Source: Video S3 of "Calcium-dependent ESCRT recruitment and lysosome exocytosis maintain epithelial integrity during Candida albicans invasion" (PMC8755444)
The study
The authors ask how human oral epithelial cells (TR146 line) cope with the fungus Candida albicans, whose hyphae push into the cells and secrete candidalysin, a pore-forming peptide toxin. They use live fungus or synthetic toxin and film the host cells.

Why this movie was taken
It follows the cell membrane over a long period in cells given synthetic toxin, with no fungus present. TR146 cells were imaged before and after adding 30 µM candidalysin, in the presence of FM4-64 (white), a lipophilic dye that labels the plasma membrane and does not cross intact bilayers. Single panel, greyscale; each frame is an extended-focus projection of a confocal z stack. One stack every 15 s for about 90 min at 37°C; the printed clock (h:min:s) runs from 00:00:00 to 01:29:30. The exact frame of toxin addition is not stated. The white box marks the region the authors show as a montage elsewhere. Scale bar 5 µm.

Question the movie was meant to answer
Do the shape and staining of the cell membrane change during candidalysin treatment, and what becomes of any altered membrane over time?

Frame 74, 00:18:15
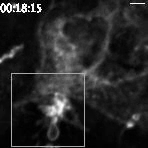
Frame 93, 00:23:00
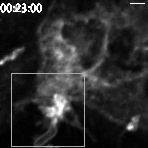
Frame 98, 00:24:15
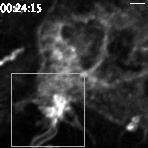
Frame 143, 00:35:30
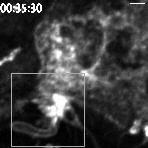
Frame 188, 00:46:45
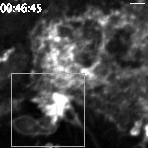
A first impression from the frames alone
Membrane accumulation is uncoupled from dye flooding: the lower-right cell forms a clump but does not flood for over 70 min. At the first clump, cytoplasmic staining follows within about a minute. At the second site a compact body forms just as fast (17:00-18:00) and later becomes a cluster of rounded bodies, yet the cell it appears to sit on gains only gradual mottled staining and is still clearly dimmer than both flooded cells at 01:29:30. Inference: a local membrane response may succeed here, with the accumulation marking a patch that contained damage, whereas in the first cell it was overwhelmed. If so, the size or site of accumulation relative to dye entry could separate protected from failing cells. Caveats: attachment of the second body to this cell is not proven, the old ring predates the response, and only one site of each kind is seen.

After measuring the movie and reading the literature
Small membrane clump beside a cell that stays unflooded
After a fungal toxin is added, one cell grows a big membrane clump and fills with dye within minutes, while one neighbour with a much smaller clump at its corner takes up dye only slowly for over 70 minutes; with one cell of each kind this cannot show that the clump protected it.

Candidalysin opens holes in the surface of oral epithelial cells. FM4-64 lights the outer membrane and, once the surface leaks, internal membranes. The first reader noticed that one cell makes a bright clump and floods, while a neighbour appears to make a clump and does not. That is one cell of each kind, and the tests that would show protection (breach, resealing, survival, ownership in z) cannot be run on this movie.

The raw contrast is real. In the first cell the clump starts at 03:45 and cytoplasmic staining follows in about 1-1.5 min, strongest near the clump. At the lower-right cell's corner a body appears between 16:30 and 18:00. Cytoplasm nearest it stays flat for ten minutes (25.7, 25.5, 27.6), and the cell creeps up over 70 min to less than half the flooded cells' brightness. A fixed boundary separates it from the late flood next door.

The comparison is weaker than it sounded. The second body is about seven times smaller. The upper-right cell, with no new body seen until about 65 min, brightened as slowly over the same period, so the lower-right cell looks much like an unbreached one. Against that, its slope increased slightly after the body, with overlapping intervals, and the upper-right cell's did not; a little entry is possible. The body grows where a fibre meets the corner beside old debris, so ownership is unproven, but body, debris and cell corner move together over frames 74-194, which favours attachment and corrects my first reading. In Video S2, one bleb patch brightens for 11 min while dye in the cell behind rises modestly and levels off mid-cell; colour crosstalk limits this.

The best account is ordinary variation in damage and repair: a small bleb, probably this cell's, and an intact barrier. Debris or another cell's bleb is a serious rival. Whether the body contained damage is untested.

The paper crops this movie to the first clump. Its argument nevertheless covers the general point: blebs carry repair proteins at their base, control cells have blebs without internal staining, and silencing ALG-2 reduces blebs, lets dye in and increases death. For streptolysin O, more shedding accompanied efficient repair; for candidalysin, shedding and annexin recruitment without TO-PRO3 uptake are reported. What remains is whether bleb size or timing predicts single-cell fate. The late-flooding cell shows bright bodies about 15 min before its flood: a lead to score across many cells, not evidence.

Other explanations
1. The body is debris, a shed bleb, or belongs to a fibre or a cell outside the field; about 0.30. For: it forms where a fibre meets the corner, beside old debris, with no local dye gradient, in a projection near the field edge. Against: it grows in place in about 90 s and moves with the cell's corner over frames 74-194, although the fibre and debris could be carried along.
2. Coupling exists but scales with dose (small bleb, little entry); about 0.1 as a separate cause. For: 7-fold size difference; weak slope increase after the body; in the upper-right region bright bodies at 65-69 min precede the flood from about 80 min (1 case). Against: near-body intensity is flat for 10 min (25.7, 25.5, 27.6); the upper-right bodies may be internal membrane.
3. Clipping or exposure; below 0.05. The contrast precedes clipping (frame 39: 68 versus 33) and the boundary stays fixed.

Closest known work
Nearest: PMC8755444 (source, opened). Same cells, toxin and dye; blebs as protective repair, and Fig 6C control cells with blebs but without endomembrane staining. Differs: population and silencing comparison, no paired time course in single cells.
PMC3931818 (opened): streptolysin O; more microvesicles per cell in experiments that repaired efficiently, and pores cleared inside blebs while calcium in the cell body stays low. Different toxin, cells and reporter.
PMC12847973 (opened): candidalysin shed on microvesicles; annexins reach the membrane without TO-PRO3 uptake, in about 20% (A2) or 60% (A6) of cells. Same toxin; no FM4-64 blebs.
PMC3131879 and PMC3124372 (blebbing and streptolysin O): tried, not available; titles only, leads and not tests.
Left as new: only the untested idea that bleb size or timing predicts dye entry cell by cell.

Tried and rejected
Repeated frames: none; jumps are exposure flicker, and frame 85 has a one-frame blob. Clipping as cause: rejected. Late flood entering the lower-right cell: rejected by kymographs. Dye gradient from body 2: none found, while the same kind of banding finds one at clump 1. Slope change after the body: small, intervals overlap, inconclusive. My first claim that the body drifts more than the cell edge is withdrawn: at the corner they move together. Edge tracks after frame 200 and the box right of the fibre were discarded as unreliable.

